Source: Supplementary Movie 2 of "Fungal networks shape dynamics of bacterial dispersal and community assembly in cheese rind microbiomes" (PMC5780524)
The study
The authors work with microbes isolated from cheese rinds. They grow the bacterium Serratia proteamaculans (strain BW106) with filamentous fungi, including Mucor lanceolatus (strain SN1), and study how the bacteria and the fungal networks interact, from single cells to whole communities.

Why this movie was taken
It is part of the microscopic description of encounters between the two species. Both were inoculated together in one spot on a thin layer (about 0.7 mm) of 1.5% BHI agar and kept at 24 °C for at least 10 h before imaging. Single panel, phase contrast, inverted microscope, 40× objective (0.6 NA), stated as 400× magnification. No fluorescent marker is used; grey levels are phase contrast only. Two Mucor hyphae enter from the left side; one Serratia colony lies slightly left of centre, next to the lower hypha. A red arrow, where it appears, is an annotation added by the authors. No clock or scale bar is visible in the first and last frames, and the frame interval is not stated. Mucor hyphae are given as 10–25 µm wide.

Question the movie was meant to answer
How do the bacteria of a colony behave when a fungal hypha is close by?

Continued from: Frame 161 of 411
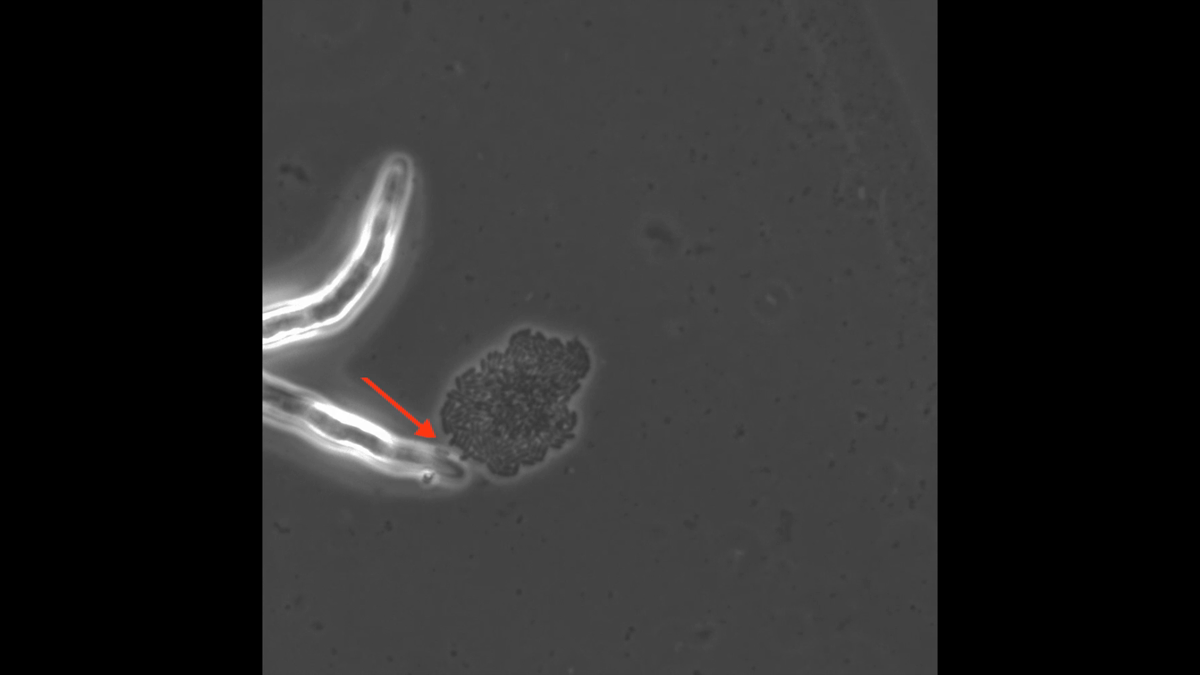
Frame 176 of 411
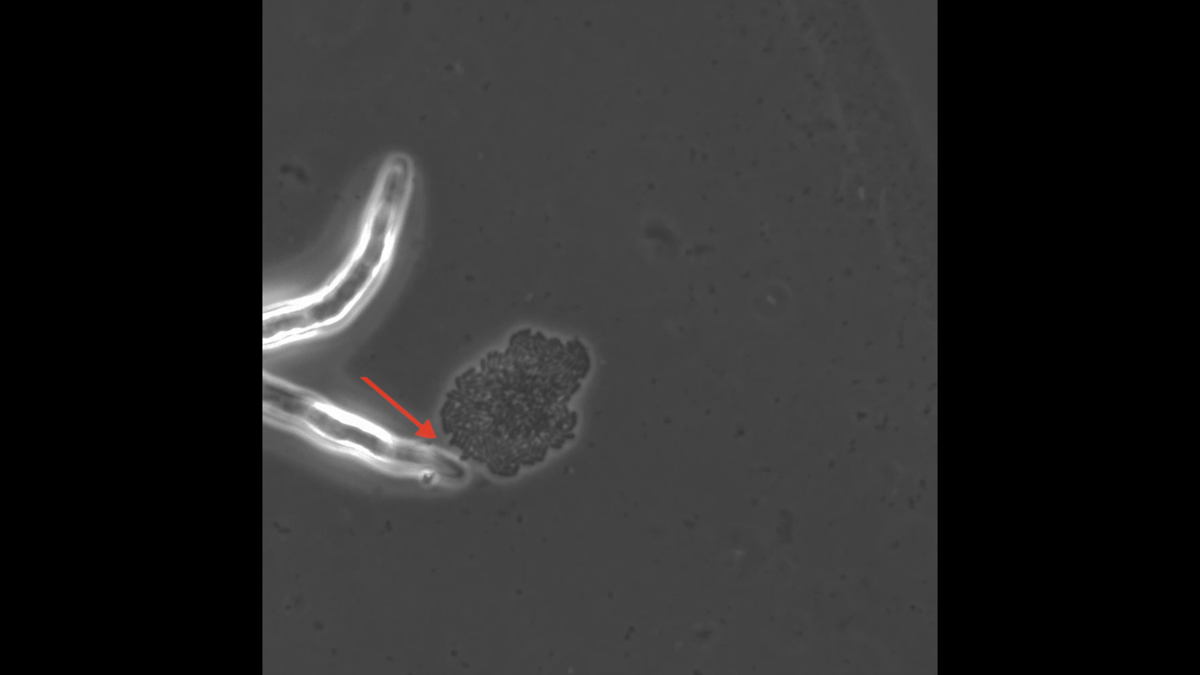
The released Serratia cell travels on along the lower hypha, away from the apex. It covers a little more than one cell length on the colony-facing flank in this interval, lying roughly along the wall. As it enters the stronger halo its outline pales, which can look like a body leaving the wall, but it is one continuous rod. Since it turned at the tip it has held one direction, so the hyphal liquid is acting as a path for it, at least over a few cell lengths. A directed run of this kind fits swimming better than random jitter.

On the upper hypha the other rod goes a little farther toward the older part, hugging the wall, then turns back toward the tip by about half a cell length. A reversal on the same wall argues against a steady current sweeping cells along. The colony corner stays as the first cell left it, no second rod follows, and neither Mucor tip advances.

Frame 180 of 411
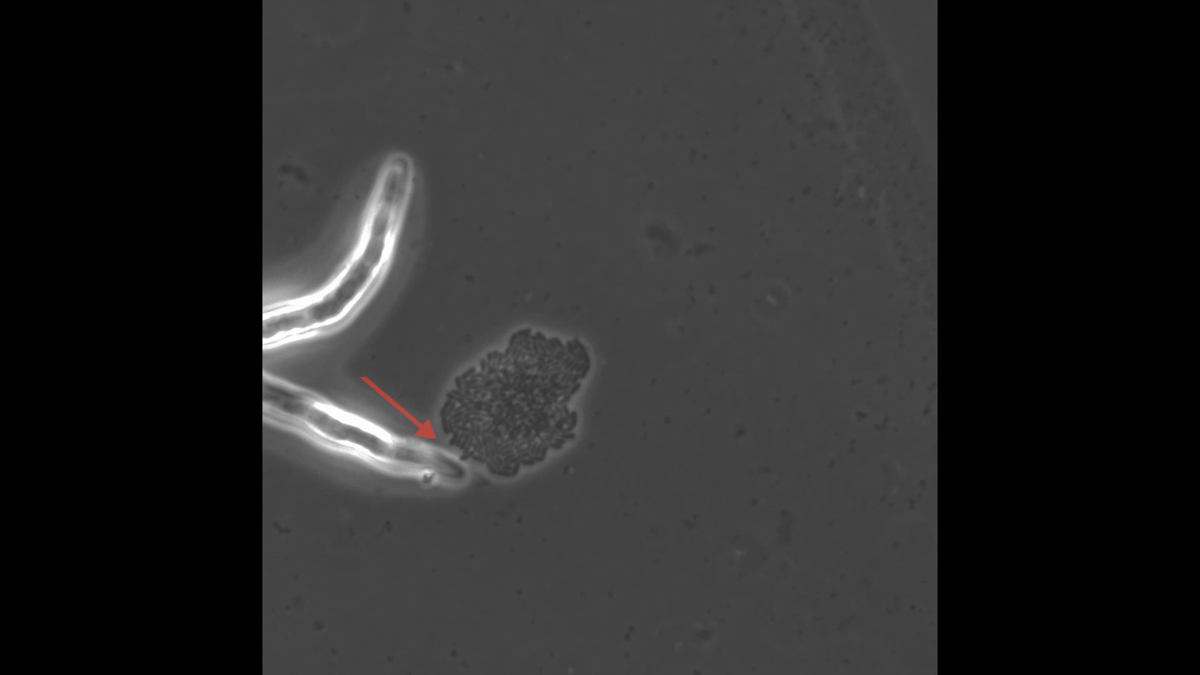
The released Serratia cell keeps moving back along the lower hypha. In these few frames it covers about half a cell length on the colony-facing flank, almost parallel to the wall, toward the place where the strongly refractile part of the hypha begins. It is very faint against the halo and can seem to vanish, but the same rod persists from frame to frame. It is thus neither lodged at the film's edge nor lost.

The rod on the upper hypha runs the other way relative to its own tip: it covers about one cell length toward the apex, having lately reversed. The two cells move at similar rates but in different senses along their hyphae, which suggests each sets its own course, as swimmers would. Local flow differing between the two hyphae cannot be excluded. The colony corner holds, with no new departure, and neither Mucor apex advances.

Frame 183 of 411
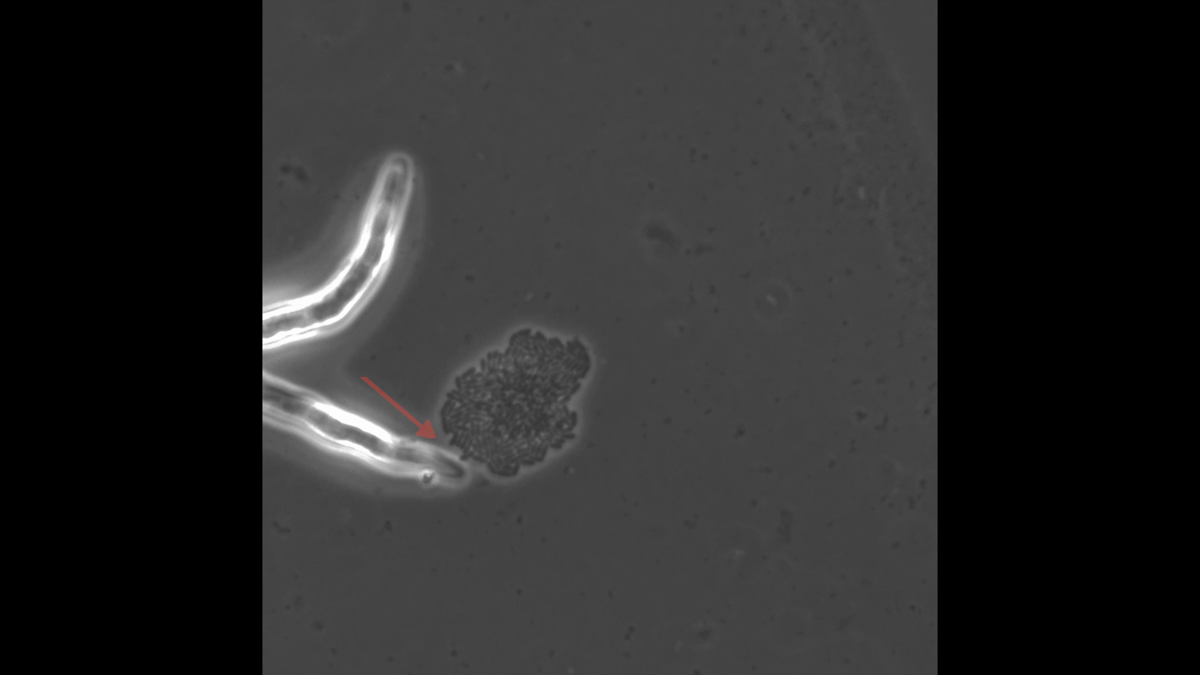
Both Serratia cells on the hyphae are still travelling, although the colony itself is quiet. The released cell moves back by a further third to half of a cell length along the colony-facing flank of the lower hypha. It now comes up to the edge of the strongly refractile part of the hypha, where halo makes it hard to see. The rod on the upper hypha keeps running toward its tip by about half a cell length, close against the wall.

The corner packets keep their bearings and no further rod crosses the gap. One departure has not loosened the neighbours, which fits release that depends on each rod's own contact with the hyphal liquid, or on only a few cells having active flagella. A small body fixed to the far flank of the lower tip stays in place and is probably a particle or droplet stuck to the wall. Neither Mucor apex advances.

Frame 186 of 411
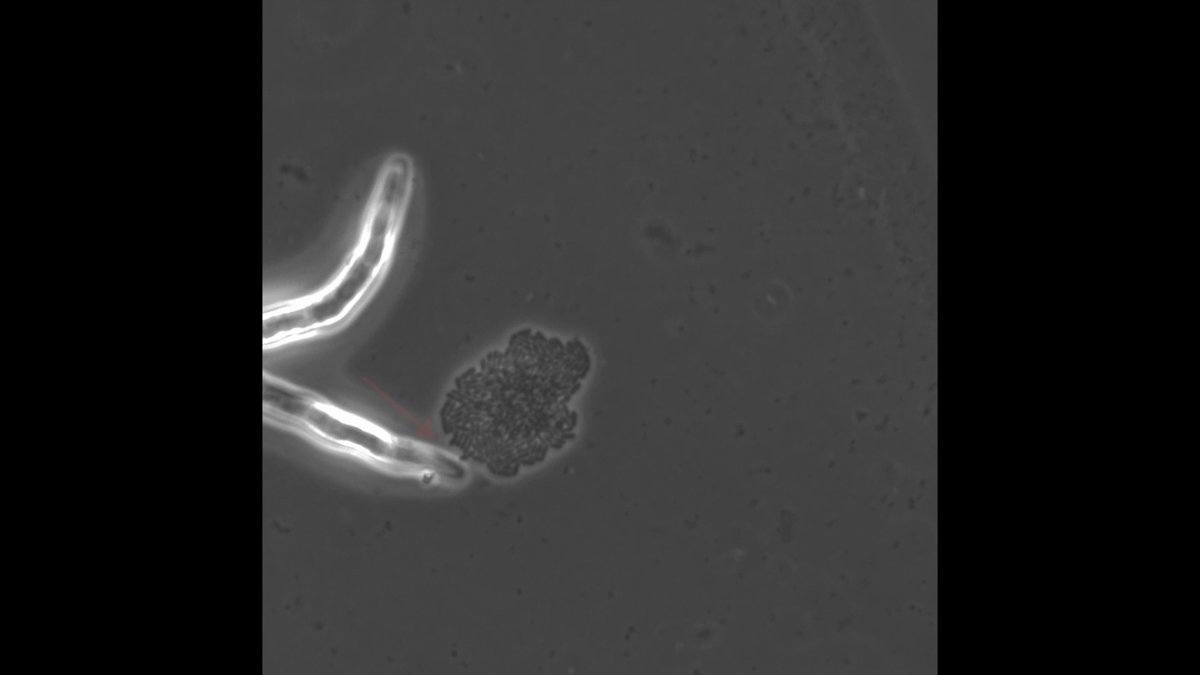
The released Serratia cell slows as it reaches the edge of the strongly refractile part of the lower hypha. It gains only about a fifth of a cell length on the colony-facing flank and lies nearly along the wall. The slight change in wall texture there is this rod seen through halo. It has come about four cell lengths from the apex end of its path, so the hyphal liquid has carried it well clear of the corner where it left. Whether it is slowing because the film narrows or by its own turning cannot be told from so few frames.

The rod on the upper hypha makes another short advance toward its tip. The colony corner stays still right beside the earlier exit, so the junction is not acting as an open channel that drains cells onto the fungus. The authors' arrow fades, with no matching change in the biology, and neither Mucor apex advances.

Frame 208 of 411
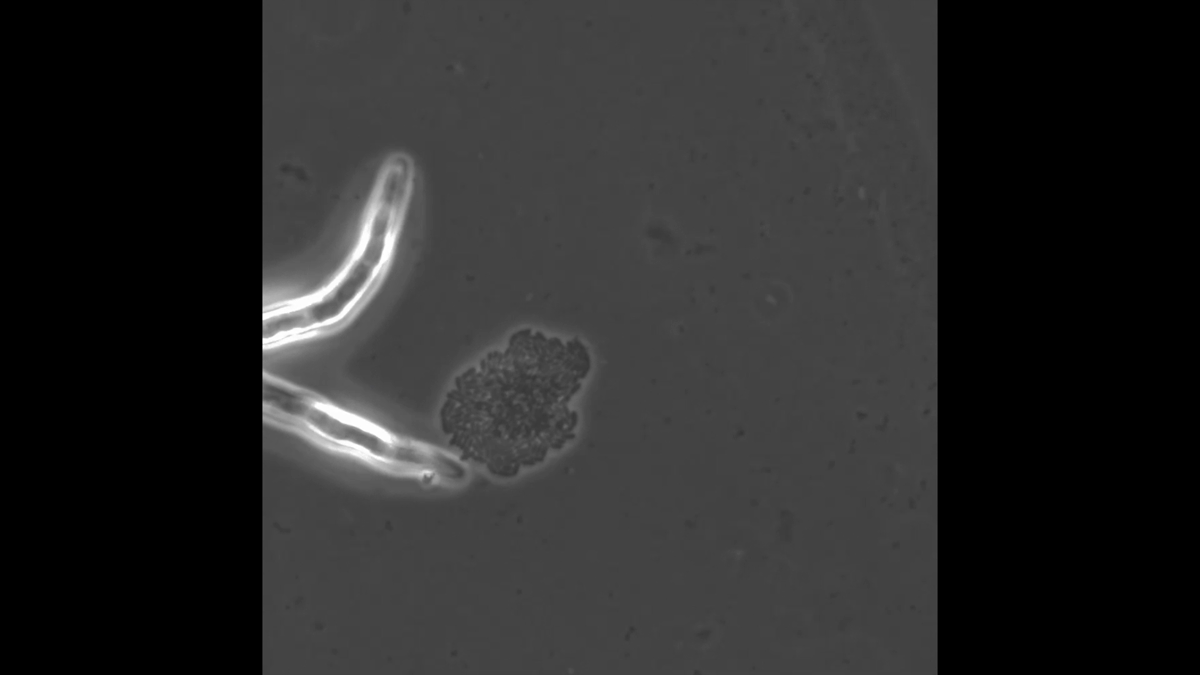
The released Serratia cell has stopped travelling and now hunts back and forth. It moves about half a cell length toward the apex, then returns to where the strongly refractile part of the lower hypha begins, and its bearing rocks as it goes. Net progress is almost nil, after a run of several cell lengths. Perhaps the film changes depth or shape here and turns the cell back, or the cell has lost its heading; small random jitter could also give part of this movement.

The rod on the upper hypha behaves differently. It finishes its short run toward the tip, turns, and then heads back toward the older part of the hypha by about two to three cell lengths. With a second reversal on the same stretch of wall, self-propulsion is now the better reading and steady flow the poorer one. The colony keeps its packing, the corner notch stays empty and no other cell crosses. Neither Mucor apex advances.

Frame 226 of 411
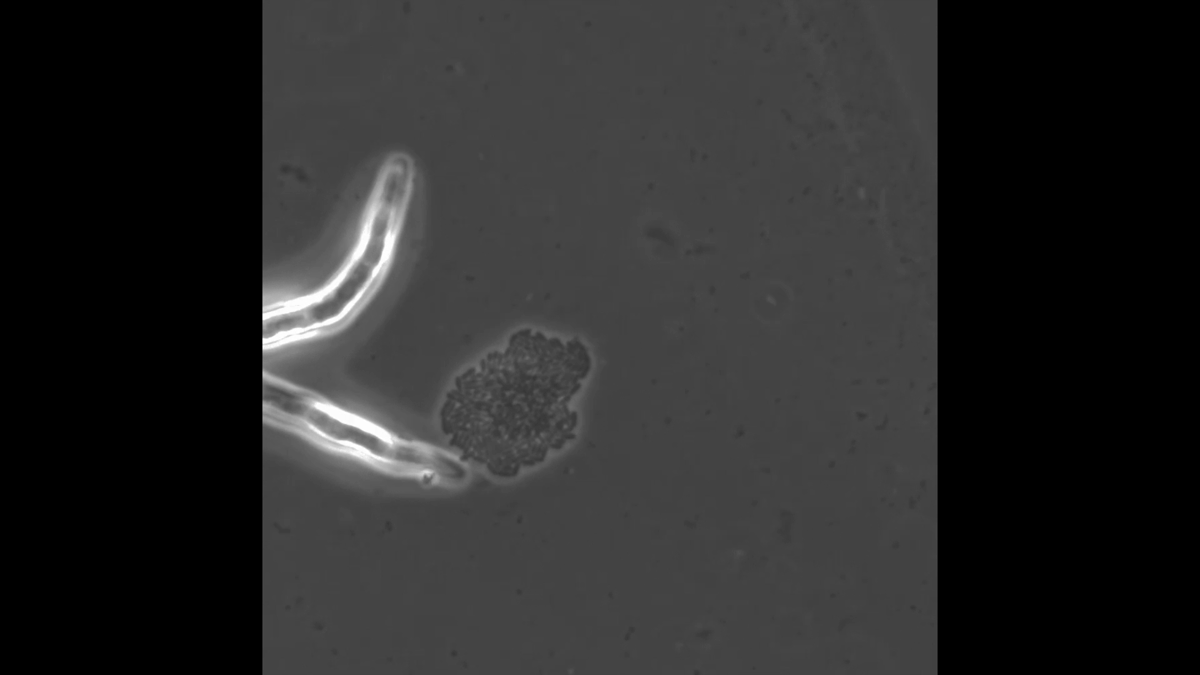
The two Serratia cells on the fungus now differ plainly: one is stalled and the other travels. The released cell stays on the colony-facing flank of the lower hypha, within about half a cell length of where the strongly refractile part begins, and keeps rocking. The rod on the upper hypha continues toward the older part of that hypha by two to three cell lengths, with no further reversal, close against the wall. Both are in the same kind of pale collar, so the difference may lie in the local shape of the film or in the cells themselves.

The colony stays packed and releases no further cell. Its rods show the same side-by-side packets and outline, so the earlier blur was lost focus and not jostling. Packed rods stay put long after one neighbour left, so a departing cell does not draw others along. Neither Mucor apex advances.

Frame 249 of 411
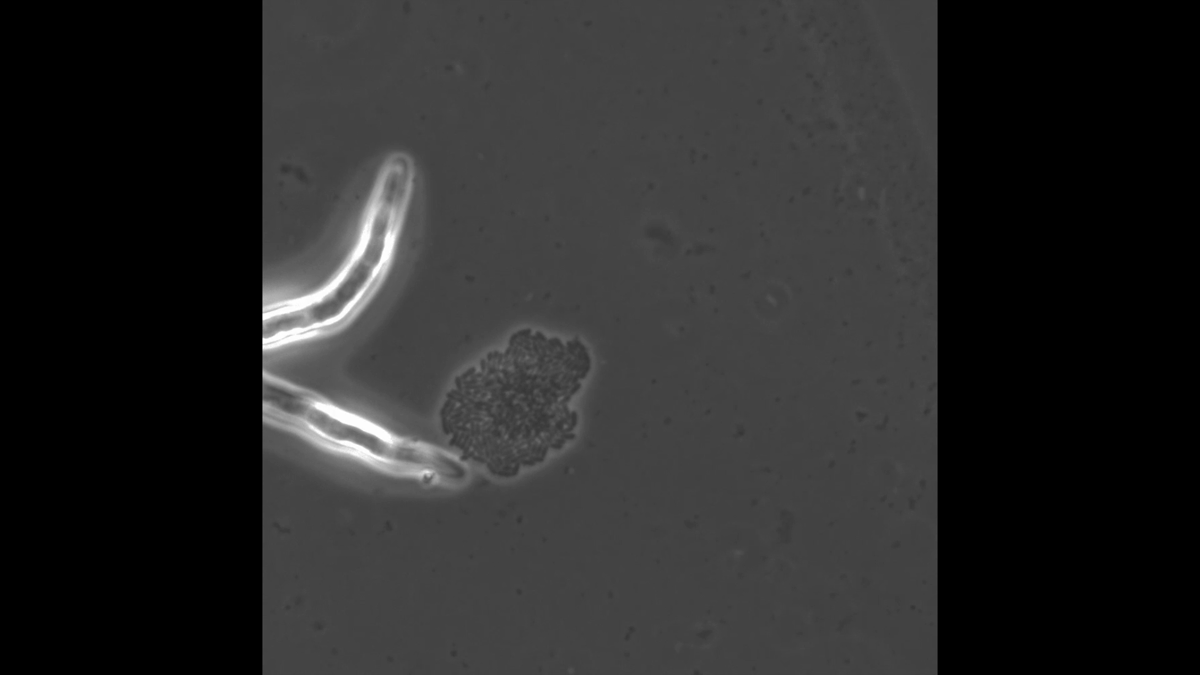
A bacterium leaves the scene along the fungus, toward its older part. The rod on the upper hypha keeps hugging the flank away from the colony and passes out of view at about frame 240. From beside the tip, where it was first seen, it has covered well over ten cell lengths of wall despite turning back once on the way. This is the clearest sign in the movie that a hypha's liquid can carry a Serratia cell over a distance, although that cell's origin was not seen.

On the lower hypha the released cell still hunts around one place. Toward the end it moves about half a cell length toward the apex and its leading end tips outward, so it shows as a small dark patch at the wall's edge. The same rod has been there all along, and it is not a new departure. The corner notch stays empty and the colony's packing is unchanged. Neither Mucor apex advances.

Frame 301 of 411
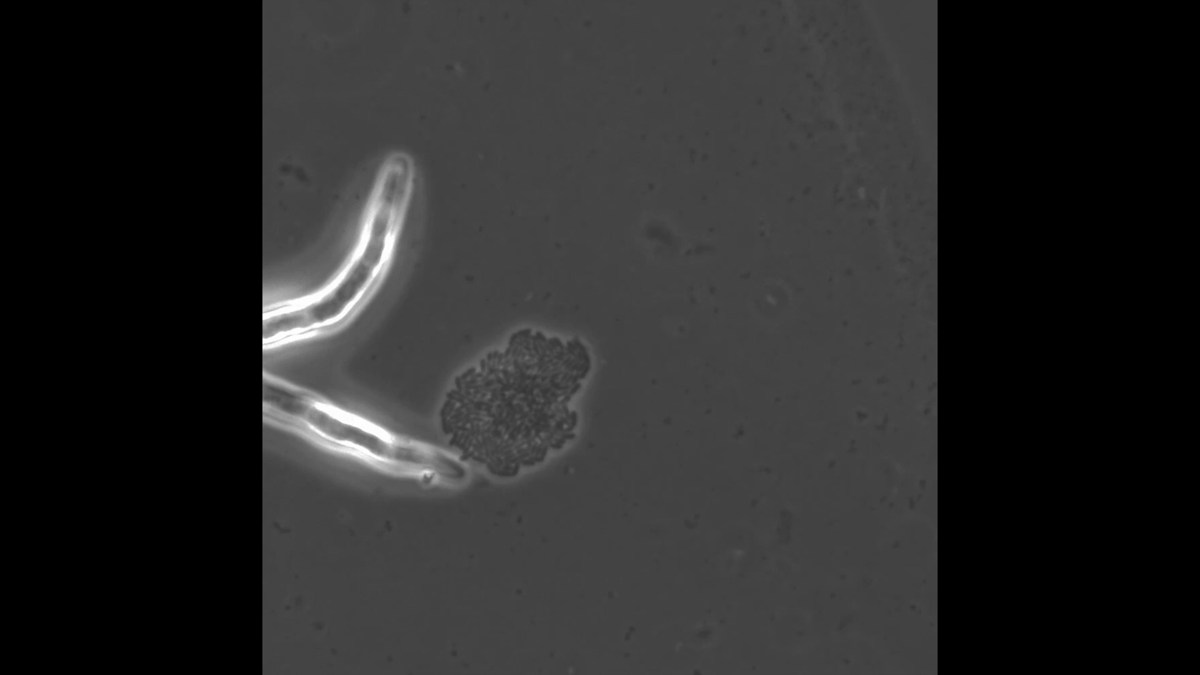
The released Serratia cell remains on one short stretch of the lower hypha's wall and keeps turning. It first drifts back by about one cell length to the edge of the strongly refractile part. Around frames 287–293 it swings steeply outward, pointing well away from the wall toward the edge of the pale collar, then lies down along the wall again. It fades and returns to view because halo covers it when it lies close in; it is a single cell and does not come and go.

Repeated turning without net progress fits a swimmer confined in a narrow film that meets its margin and is turned back. A cell loosely tethered to the wall at one end would also swing like this. No bacterium is now visible on the upper hypha, and none leaves the colony: the corner notch stays empty and the packets hold. Active movement beside a still colony supports access to liquid as the limit, although differences in flagellation remain possible. Neither Mucor apex advances.

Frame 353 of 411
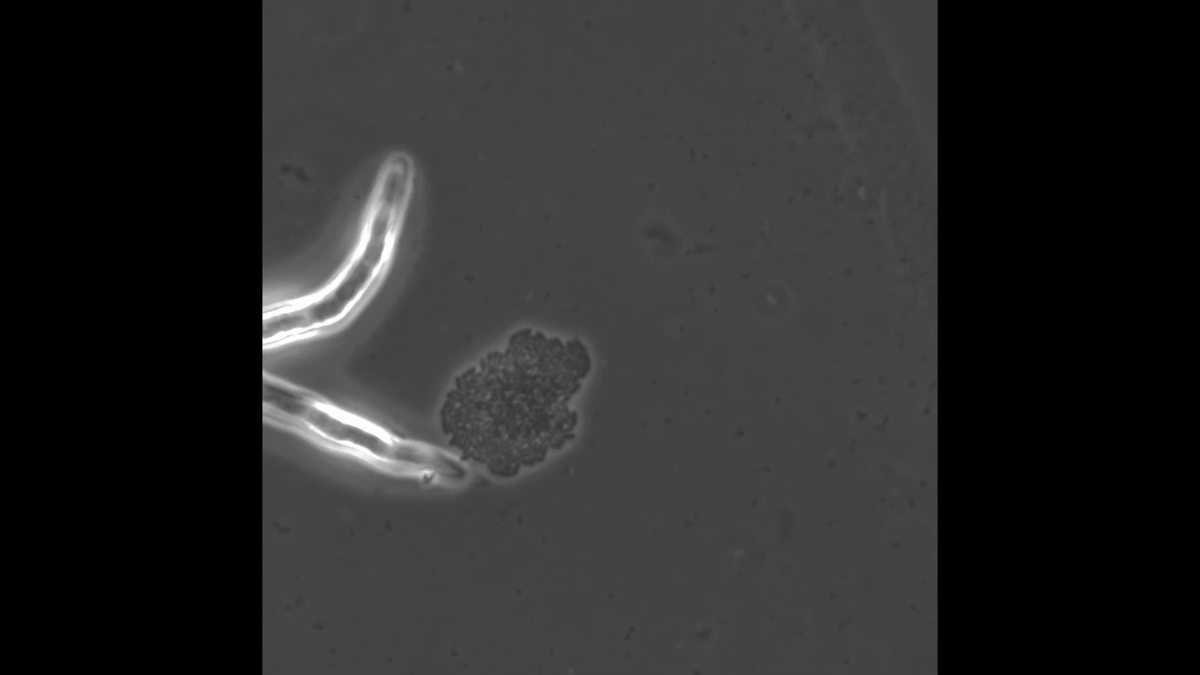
The released Serratia cell is still held to the same stretch of the lower hypha. Throughout this interval it stays within about half a cell length along the colony-facing flank, beside the edge of the strongly refractile part, while its bearing changes often. Early on it swings out and back; around frames 342–349 it again points outward from the wall, then swings down toward the wall at the close. The middle of the interval, when it seems absent, is only the rod lying flat within the halo.

Persistent rocking about one point fits either a cell swimming against the edge of its film or one partly stuck by an end to the wall. The cell is not resting, because it turns far more than the packed rods, which show no change of bearing at all. The colony supplies no new swimmer, and no rod is seen on the upper hypha. Neither Mucor apex advances, so hyphal growth is not moving the cell.

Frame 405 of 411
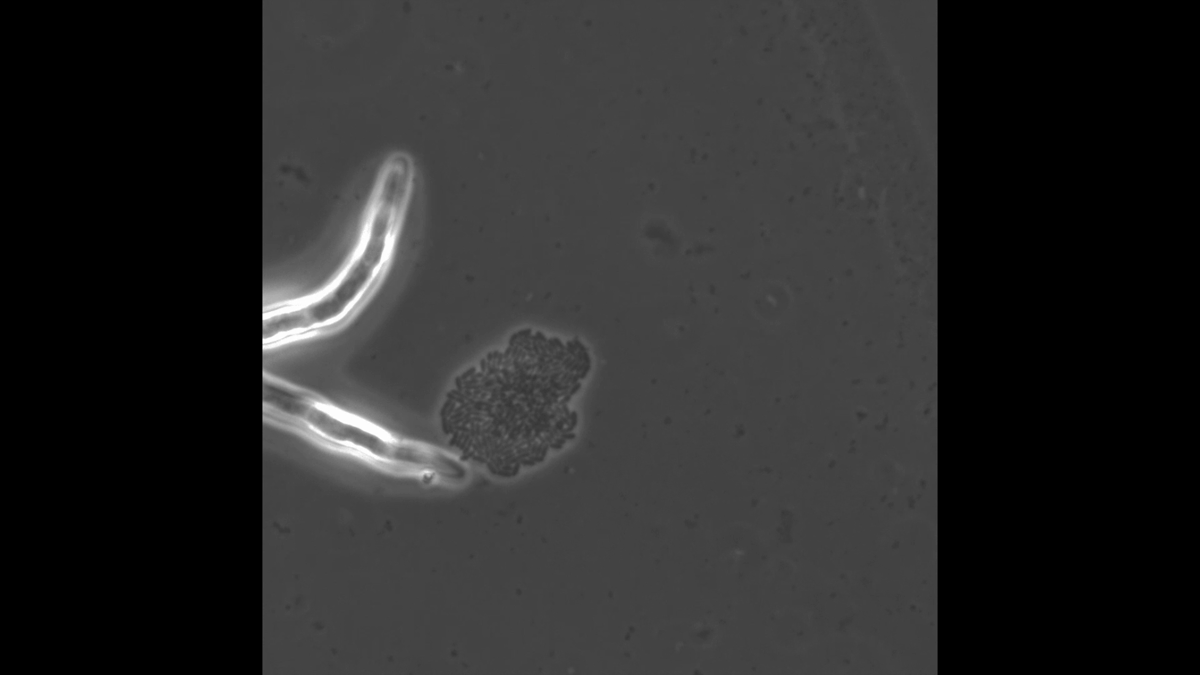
The released Serratia cell breaks briefly from its stretch of wall on the lower hypha and then returns. It first points outward from the wall around frames 357–365, then lies down and runs almost one cell length toward the apex, reaching its farthest point near frame 385. After that it turns back and ends where it began, at the edge of the strongly refractile part. It stays on this flank throughout and does not swim off. A short run that ends with a return argues against a cell firmly tethered to one spot, and fits a swimmer turned back at both ends of a small pocket of liquid.

The colony ends almost as it began: inner and corner rods hold, only the notch left by the departed rod is empty, and no new cell crosses. With neither visible colony growth nor tip advance, the whole movie probably covers only minutes or less. On that timescale, the hyphal film lets a single cell move without mobilising the packed colony.

